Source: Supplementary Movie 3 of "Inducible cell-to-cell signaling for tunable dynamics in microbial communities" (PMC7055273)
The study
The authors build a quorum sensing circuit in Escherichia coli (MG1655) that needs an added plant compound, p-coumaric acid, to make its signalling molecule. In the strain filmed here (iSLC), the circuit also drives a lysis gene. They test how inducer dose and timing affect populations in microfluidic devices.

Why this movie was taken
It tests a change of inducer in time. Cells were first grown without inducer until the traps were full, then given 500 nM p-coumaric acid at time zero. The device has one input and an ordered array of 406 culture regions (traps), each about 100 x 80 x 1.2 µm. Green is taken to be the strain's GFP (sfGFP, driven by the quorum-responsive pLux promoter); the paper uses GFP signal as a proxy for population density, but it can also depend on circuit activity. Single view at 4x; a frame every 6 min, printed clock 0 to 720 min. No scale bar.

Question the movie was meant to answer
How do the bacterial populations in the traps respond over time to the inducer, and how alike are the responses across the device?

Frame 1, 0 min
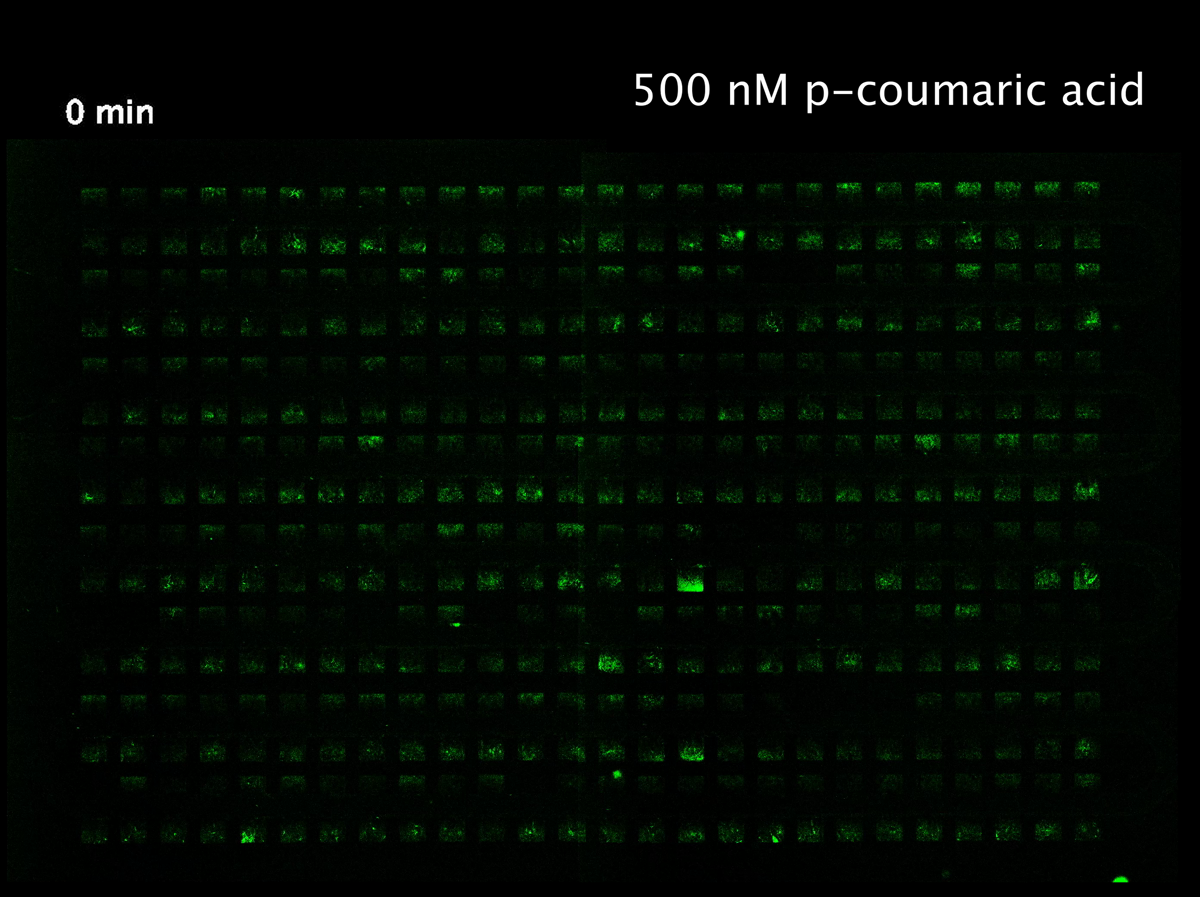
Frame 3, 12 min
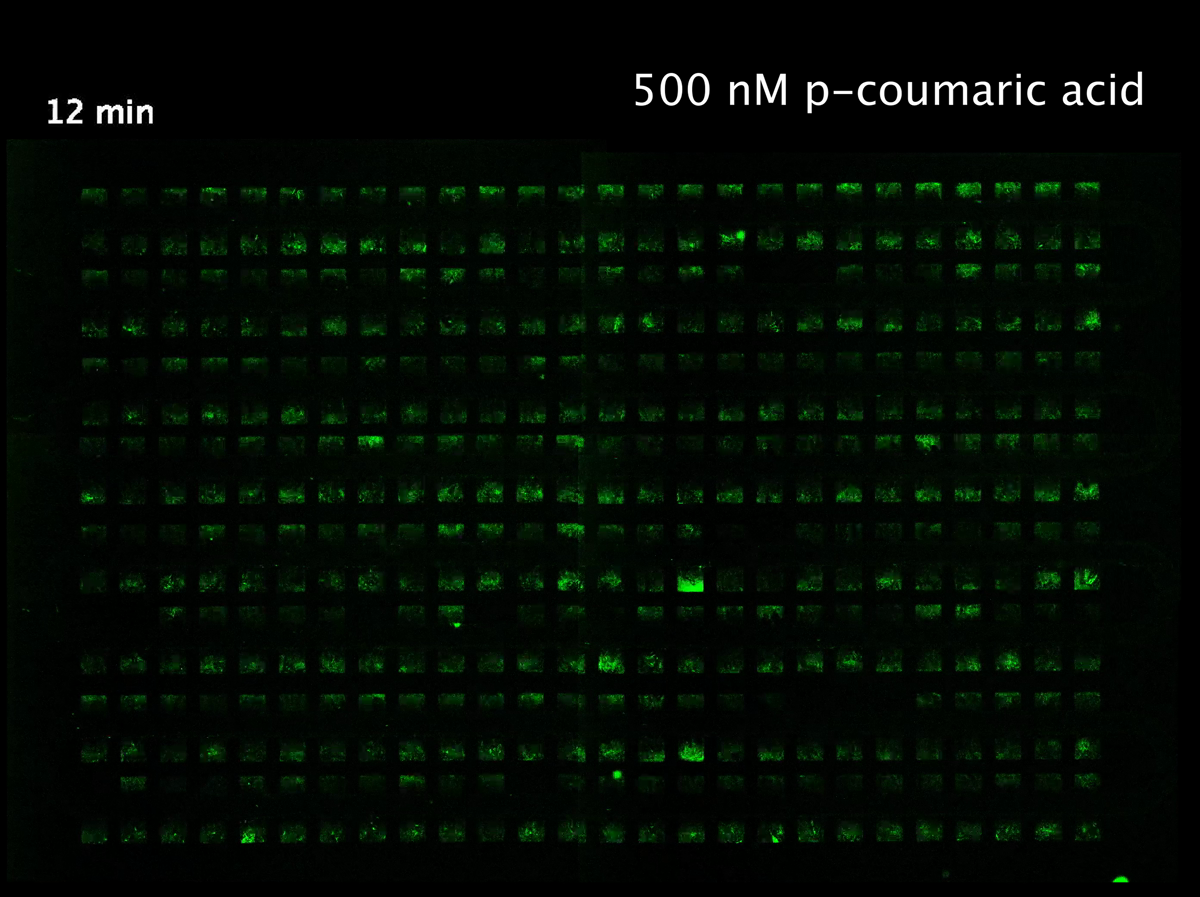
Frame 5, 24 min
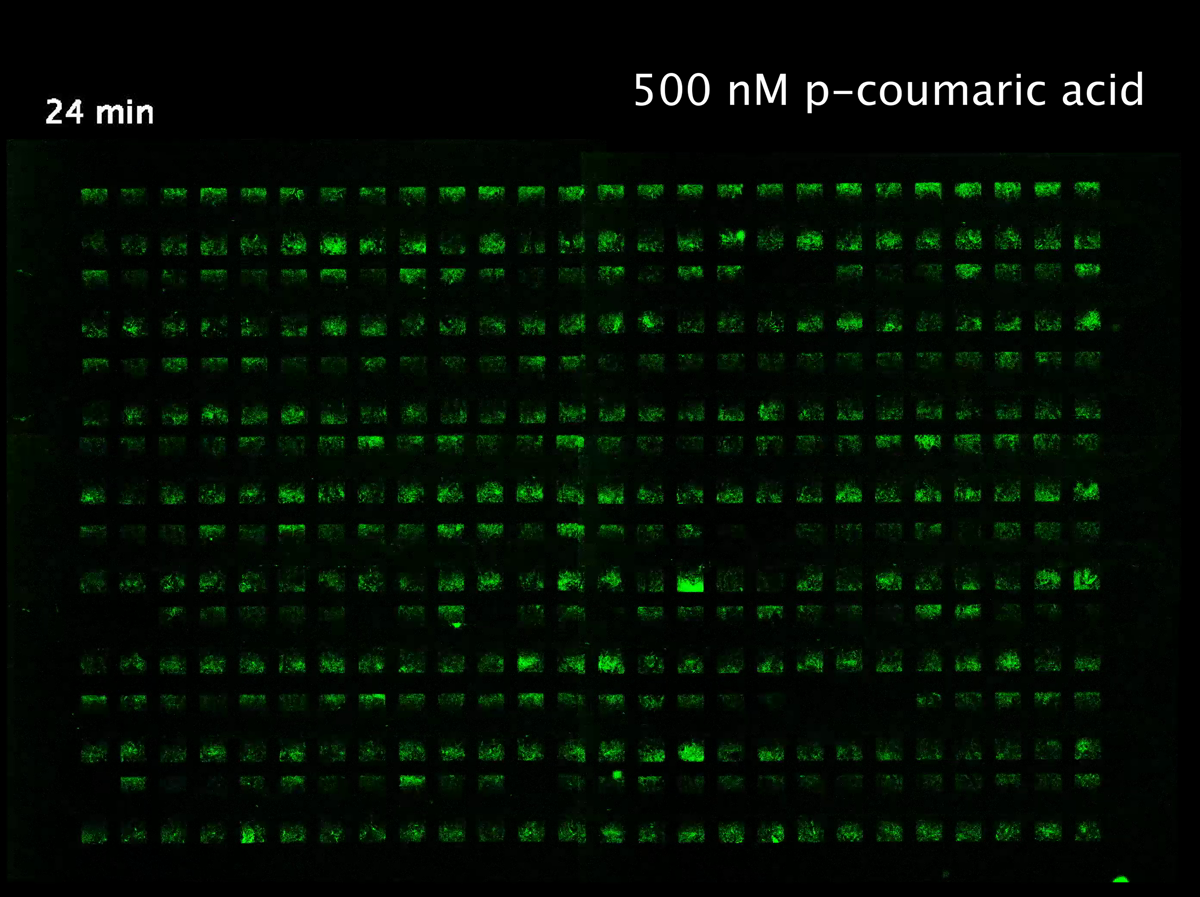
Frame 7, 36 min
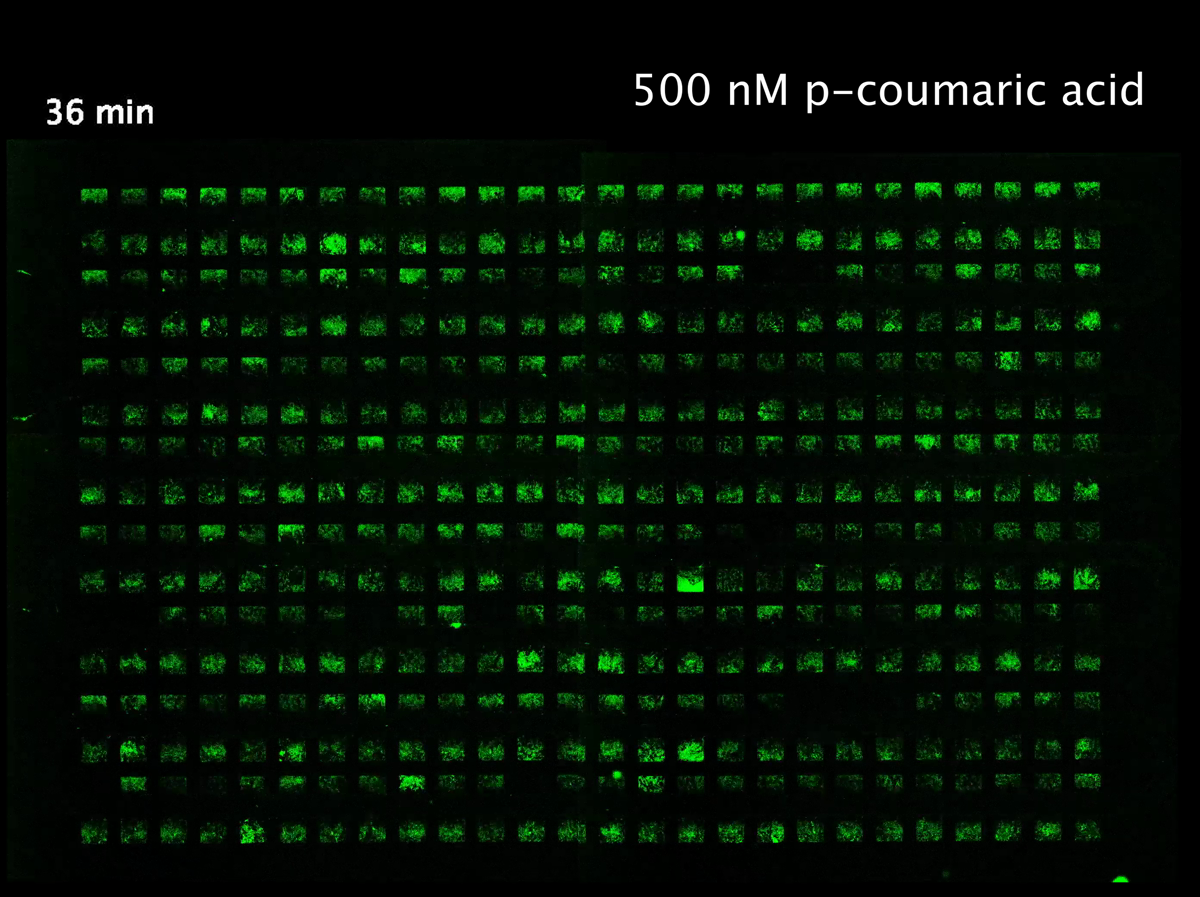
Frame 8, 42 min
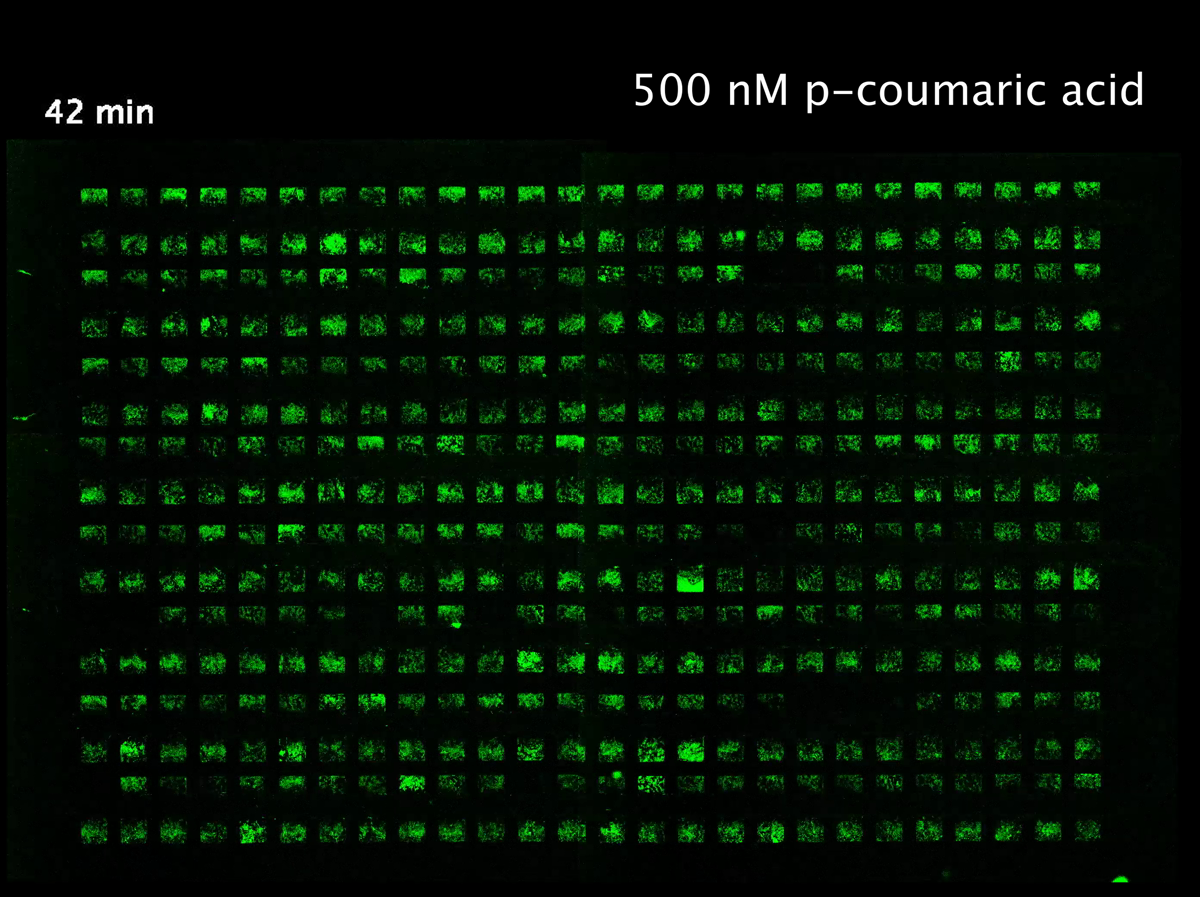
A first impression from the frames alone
Cells already bright before induction appear over-represented among those still lit at 12 h. Several conspicuous sfGFP foci and dense bands at 0 min appear in the same traps, often at the same spot, at 720 min, although the mean signal rises about fourfold and then falls below a fifth of its peak. Stable sfGFP should accumulate from pLux leak in cells that barely divide. If killing depends on division, as reported for phage lysis protein E, the same slow growth would protect them. Basal brightness could then mark a pre-existing tolerant state rather than a strong response (inference; the lysis gene's identity is not given here). Leaky variants with weakened lysis are the main alternative. There is a counterexample: one trap near mid-row in the lower row of the third pair is bright early but loses most of its band by 186 min.

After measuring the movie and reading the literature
Spots bright before killing often stay lit
In one movie, 194 of 444 bacterial spots that were bright before a kill signal were still lit 12 hours later, about five times more than chance; stalled growth is a likely reason, but neither stalled growth nor life was tested in these spots.

What could not be tested comes first. No growth, division or viability was measured in the spots discussed, and the effect was measured in one movie of one device.

When this E. coli strain receives its killing signal, its cells turn greener for about an hour and then lyse. The first reader suspected that cells bright before the signal were over-represented among what still glowed at 12 h. They are: 194 of 444 bright foci remain lit, 44 %, against 9 % for random positions in the same traps and 10 % for the same position in other traps. The relation is graded, survives removal of constant particles and the two brightest traps, and holds among spots equally bright at 60 min, from 1 in 200 for those dark at the start to over half of 34 for the brightest. But 250 of 444 are lost, about half of surviving 60-min peaks were not bright at the start, and some foci the reader named are discs outside or at the edge of traps.

The paper's 60x movie suggests why. Without inducer, about three stationary bright patches gain light for hours as neighbours flow past, as expected if leaky stable GFP is no longer diluted by division; two of them later vanish. At 110 nM four wide, vacuolated bright rods hold their place and outlast most dim cells; three vanish and the fourth fades, and their state before induction is unknown. In the main movie, spots that stayed in place for 30 min survive twice as often as spots that moved, 56 % against 28 %, yet even moved ones beat chance. Arrest before induction is the best single account, about 60 %; that it protects from the lysis protein is inference.

"Tolerant" goes further than the evidence. Final spots are static and dwindle. Spots that died doubled in signal just as survivors did, so responding does not mark survivors. Plate counts fall to one in ten thousand or less while about 6 % of trap area is lit at 6 h, though liquid and traps may differ. The clearest regrowth, in six traps, was not tied to bright starts: four of six began below the median. Remnants may be dormant, dying or dead but unlysed.

The source paper reports leak and >97 % trap death and shows bright leftovers. I found no link there between early brightness and later fate. Pre-existing slow growth is well known in antibiotic survival (openings only), so this is a new case of a known kind. A viability dye, inducer washout and single-cell tracking would decide.

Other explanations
Dying or dead cells with intact envelopes, bright by leak and stuck: fits vacuolated rods in Movie 2 and static remnants; overlaps the lead account and differs on viability. About 55 % for what the 12 h remnants are; less at time zero, untested.
Local jamming or niche that holds cells and GFP in place: same-position control gives only 9.6 %, but packing within a trap was not measured. 20 % as main cause.
Debris or autofluorescent particles: likely for discs outside or at the edge of traps; the effect stays at 40 % vs 8 % without 27 flat foci. 5 % as main cause.
Threshold, shading or display scaling: equal-peak matching, separated end values and row/column partial correlation argue against. Under 5 %.
Leaky variants with weakened lysis: should grow and spread; lit remnants do not. 10 %. The brightest trap (row 10, column 16 of the grid) keeps a band but erodes. The six regrowing traps may hold escape mutants; not testable.

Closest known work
Nearest opened: PMC7055273 (source, passages and Fig. 3) has the leak, the killing and the bright remnants; left as new is the measured link between brightness at 0 min and light at 720 min.
PMC5362813 (opened, passages): gene E ghosts; with E alone lysis of all cells took 30 h, 24 h with endolysin. Slow tail of E lysis, no single-cell state.
Search openings only, not opened: PMC2377270 (GFP dilution reports E. coli division; same principle, no lysis circuit); PMC8084331 (low-ATP cells survive ampicillin; pre-existing tolerance with viability shown); PMC10581089 (E. coli primed for survival before antibiotic); PMC12864937 (UPEC survival of ampicillin independent of single-cell growth rate, which speaks against assuming arrest protects); PMC11411163 (mutational escape in lysis-driven therapy).

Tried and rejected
Drift, saturation, row/column shading, threshold and trap-peak confounds did not explain the effect. Off-trap discs as cells: rejected. Doubling of signal as proof of life in survivors: dropped, lost foci double too. Lit remnants as the regrowing cells: not supported. Movie 1 pixel test kept as weak support. One plot failed after its numbers printed. Searches on division-dependent E lysis and kill-switch survivors gave no direct test.

